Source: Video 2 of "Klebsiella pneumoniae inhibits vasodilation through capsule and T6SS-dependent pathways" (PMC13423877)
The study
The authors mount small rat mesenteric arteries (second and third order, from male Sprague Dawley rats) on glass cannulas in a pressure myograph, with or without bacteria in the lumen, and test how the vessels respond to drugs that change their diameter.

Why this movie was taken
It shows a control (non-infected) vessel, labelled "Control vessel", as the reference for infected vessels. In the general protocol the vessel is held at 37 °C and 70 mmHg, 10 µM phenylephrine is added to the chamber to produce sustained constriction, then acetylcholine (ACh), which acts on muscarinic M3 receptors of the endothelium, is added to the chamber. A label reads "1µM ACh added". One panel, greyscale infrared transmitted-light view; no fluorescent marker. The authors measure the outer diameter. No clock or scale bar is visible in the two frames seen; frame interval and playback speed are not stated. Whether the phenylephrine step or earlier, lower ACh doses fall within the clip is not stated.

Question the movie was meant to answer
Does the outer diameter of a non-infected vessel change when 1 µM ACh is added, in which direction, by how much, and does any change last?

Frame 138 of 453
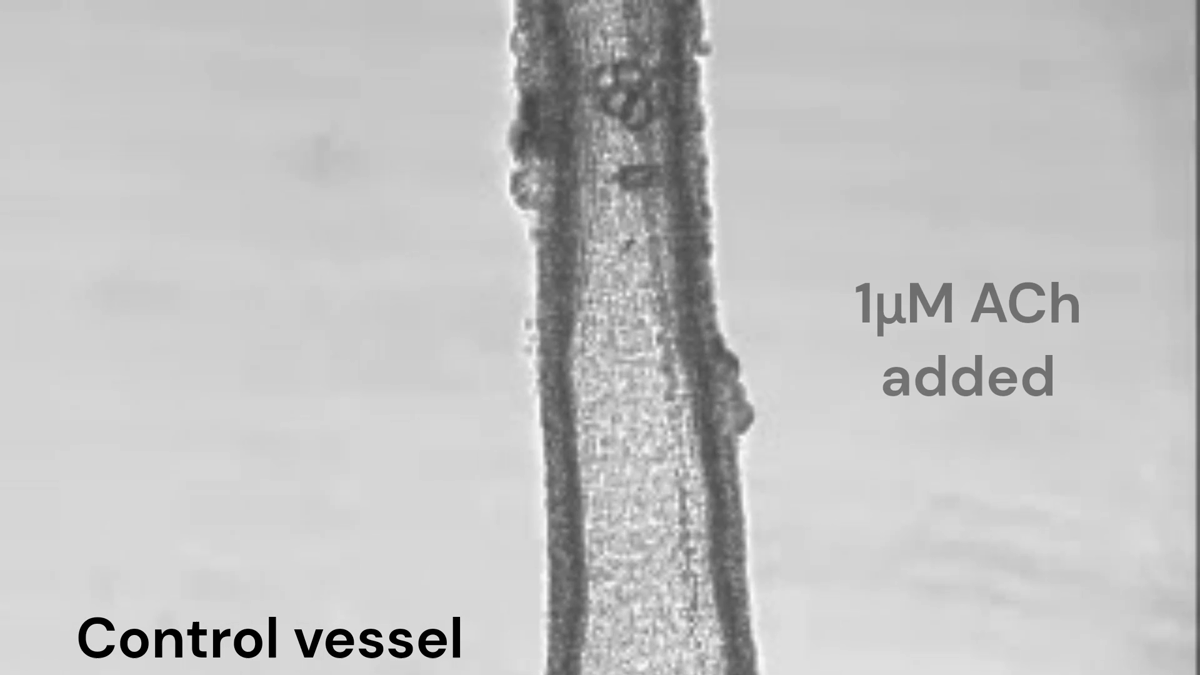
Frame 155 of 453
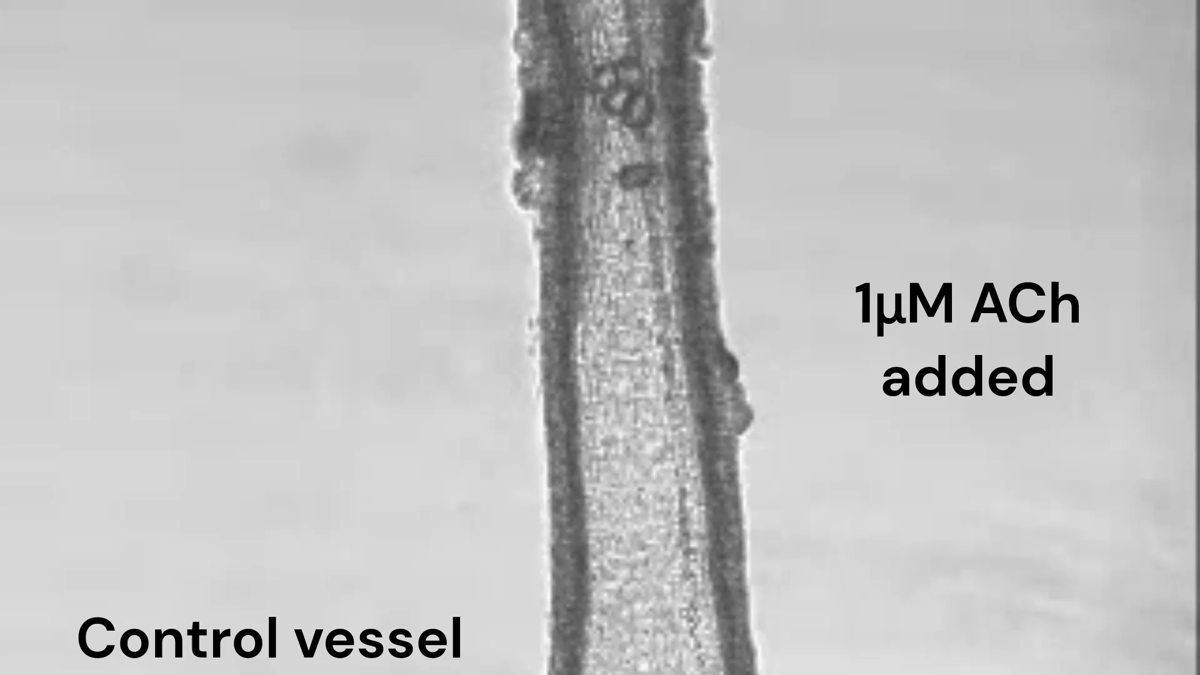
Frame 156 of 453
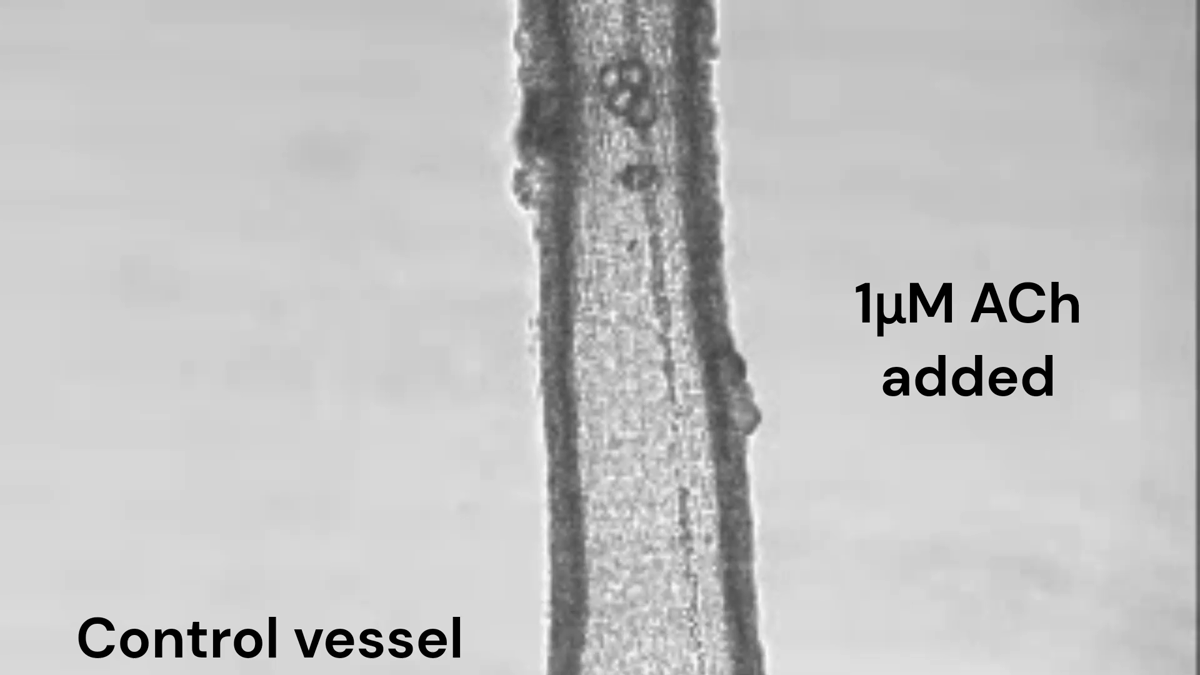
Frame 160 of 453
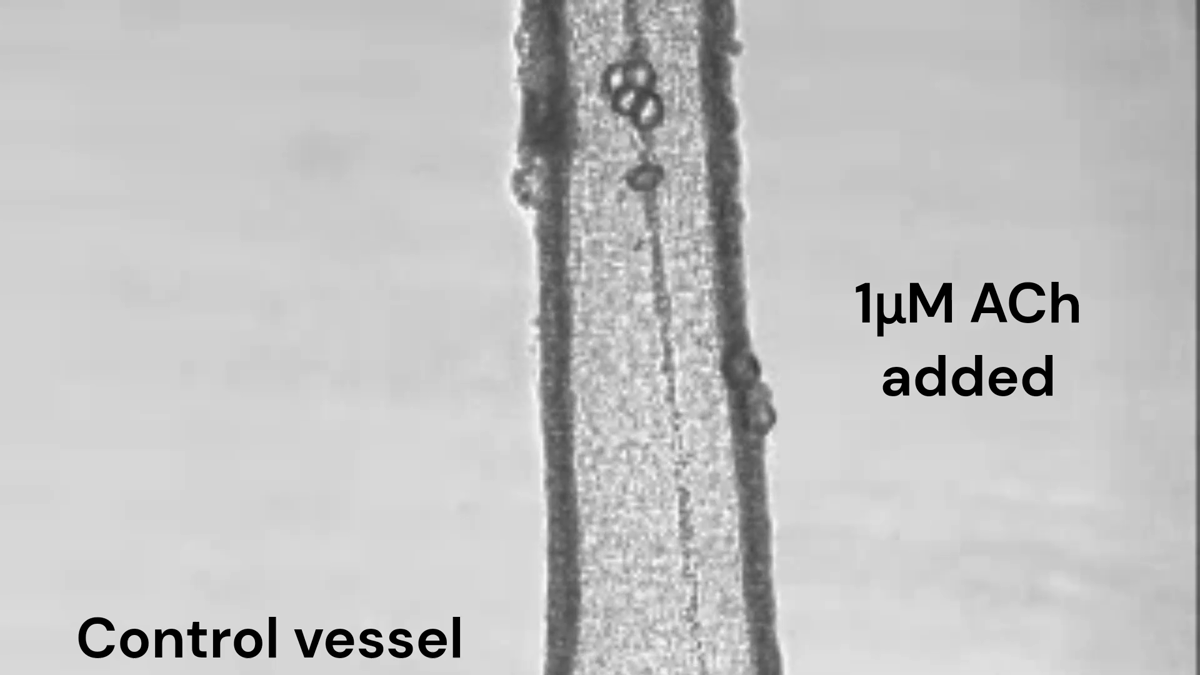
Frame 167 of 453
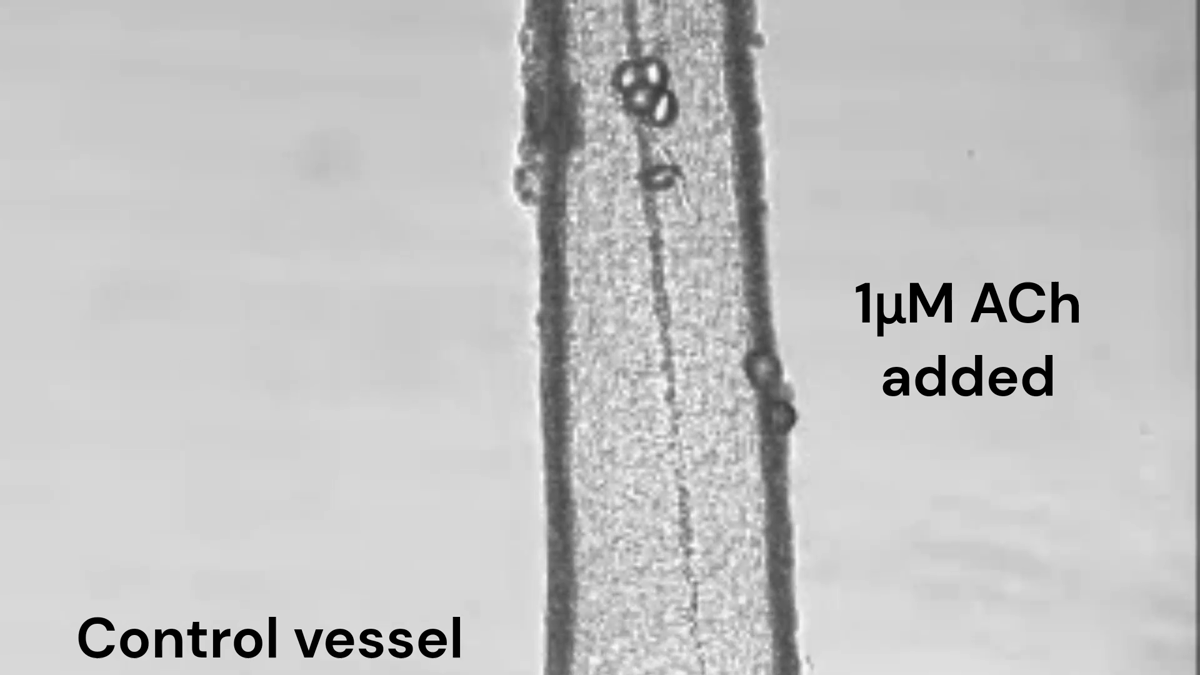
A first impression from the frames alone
The artery may rotate about its long axis as it dilates. The thin line stays almost fixed in the image from about frame 138 onward while the more mobile wall moves far outward. Relative to the vessel, the line therefore goes from well off-centre, near the mobile wall, to roughly the midline. The edge clump starts projecting beyond that wall and ends overlying the lumen, although a purely radial expansion should leave an edge marker at the edge. The line, bodies and clump sharpen into focus, so they probably share one face; relative to the vessel they shift toward the fixed wall. The dark patch stays blurred, so it is probably on the opposite face, and it shifts the opposite way. Opposite shifts on opposite faces are what rotation predicts. The notes explained these movements as simple stretching or midline following, which does not fit the line. Relaxing smooth muscle with a helical pitch could produce torsion, or relaxation could release twist introduced at mounting. Both causes are guesses.

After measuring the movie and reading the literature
One small artery turns on its axis while relaxing
In one relaxing rat artery (1 of 3 vessels that clearly widened), the imaged stretch appears to turn by about 16 degrees about its long axis, although the thin line first taken as a sign of this is fixed to the microscope view and not to the artery.

What is missing comes first: no test here settles why the artery turns, the far-face position of one key mark is inferred, and clear rotation was seen in only one of three dilating vessels.

The first reader proposed that a control mesenteric artery rotates about its long axis as acetylcholine relaxes it. The leading evidence fails. The thin line does not travel with the artery: its dash pattern stays within one pixel, along and across, while the right wall moves about 100 pixels, bodies and clump move sideways and axially, and wall texture beside it slides axially by roughly 5-13 pixels. It is probably something on the chamber or in the optical path.

The other landmarks still favour rotation, four of four. Relative to the walls, the two sharp bodies move leftwards, one across the midline, and the edge clump moves inwards, while the blurred patch moves rightwards. Patch and bodies draw together, 77 to 48 pixels, as the vessel widens. On a cylinder with measured centre and radius, fixed angles miss the front landmarks by 8.3 pixels; one rotation angle per frame reduces this to 1.0, totalling 16 degrees. With the patch as a far-face mark the errors are 6.5 and 0.9. I did not fit uneven stretch as a competing model.

Wall texture, with the line masked, lags radial expansion in five of five rows, and a simulated non-rotating vessel gives no lag. But the lag is lopsided, strong at left and absent at the far right, which pure rotation does not predict. Some uneven stretch may be mixed in.

Repetition is weak. Video 1, another control, fits about 3 degrees in the opposite image direction and reverses on re-constriction, yet its profile suits uneven stretch equally well. Video 4, infected, reads about zero while dilating, but simulation shows the method is blind when both faces are equally visible. With one vessel per condition, nothing can be said about infection.

Both ends are tied with half-knotted sutures, and this vessel widens almost wholly to one side. Specimen-specific torsion from mounting, tethering or uneven constriction is the likeliest cause, by inference. Helical muscle pitch remains possible: the nearest paper found a small right-handed pitch in mouse carotid and predicted torsion changing with contraction.

The source paper reports outer diameter; the text passages and the two figures opened for this experiment contain no rotation. Turning a round tube does not change its diameter, so its conclusion is unaffected (inference). This is probably a mundane mechanical effect.

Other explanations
1. Helically pitched smooth muscle, about 15%. For: right-handed mean pitch in mouse carotid, with torsion predicted to change with contraction. Against: no common sign in 3 dilating vessels, though flow direction is unknown and the Video 1 and 4 readings are weak.
2. Purely radial expansion plus sideways drift, under 5%. Against: bodies and patch approach each other while the vessel widens, which neither process does. A free-shift model was not fitted.
3. Uneven circumferential stretch, about 10%. For: lopsided texture lag and one-sided widening. Against: opposite shifts of bodies and patch need a diagonal stretch pattern if the patch is on the far face; one angle fits all within 0.9 px.
4. Patch on the near face but loosely hung, about 10% for that mark. Its face is inferred from blur and motion only; without it, rival 3 gains weight.
5. The line as an artery structure, under 5%. Against: fixed while neighbouring wall moves. For: it runs nearly parallel to the vessel and is not seen in averaged images of Videos 1 and 4. Whether it is a strand, a scratch or optics is unknown.

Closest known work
PMC4792346 (opened, passages), the nearest: smooth muscle orientation in mounted mouse carotids, mean right-handed helix 2.4 deg inner and 5.0 deg outer layer; says a slight net helix will create slight torsion that changes with contraction and should be investigated. Same: torsion linked to tone. Left as new: an apparent rotation measured during ACh relaxation, in one mesenteric vessel, with cause unknown. PMC5686114 (abstract only): twist imposed on testicular artery, not driven by tone. PMC6393368 (abstract opening only): pressure myograph for diameter. Seven searches (31-37) found no direct report of ACh-driven rotation in a pressure myograph, but they cover titles and abstracts of open papers only. Myographers probably know such turning as a handling nuisance (inference).

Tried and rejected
The line as evidence: rejected, fixed in the image frame. Patch tracking before frame 177: rejected, it locked onto the dark wall; replaced by profile minima. Unmasked texture tracking: contaminated near the line, redone masked. Bias of texture toward zero motion as sole cause: unlikely, axial motion is recovered and simulated zero rotation gives zero. Right edge at y=300 hit the label and was excluded from the fit. Twist gradient along the segment: not resolved. Late movie: texture -1.0 deg over frames 234-383, but nearly a uniform offset of about -2 px and not a rotation profile. Measurements against rotation: lopsided main texture residual, Video 1's rising and Video 4's antisymmetric residuals, Video 4's zero. Not run: fits with free sideways shift or uneven stretch. Technical failures; a check produced nothing.

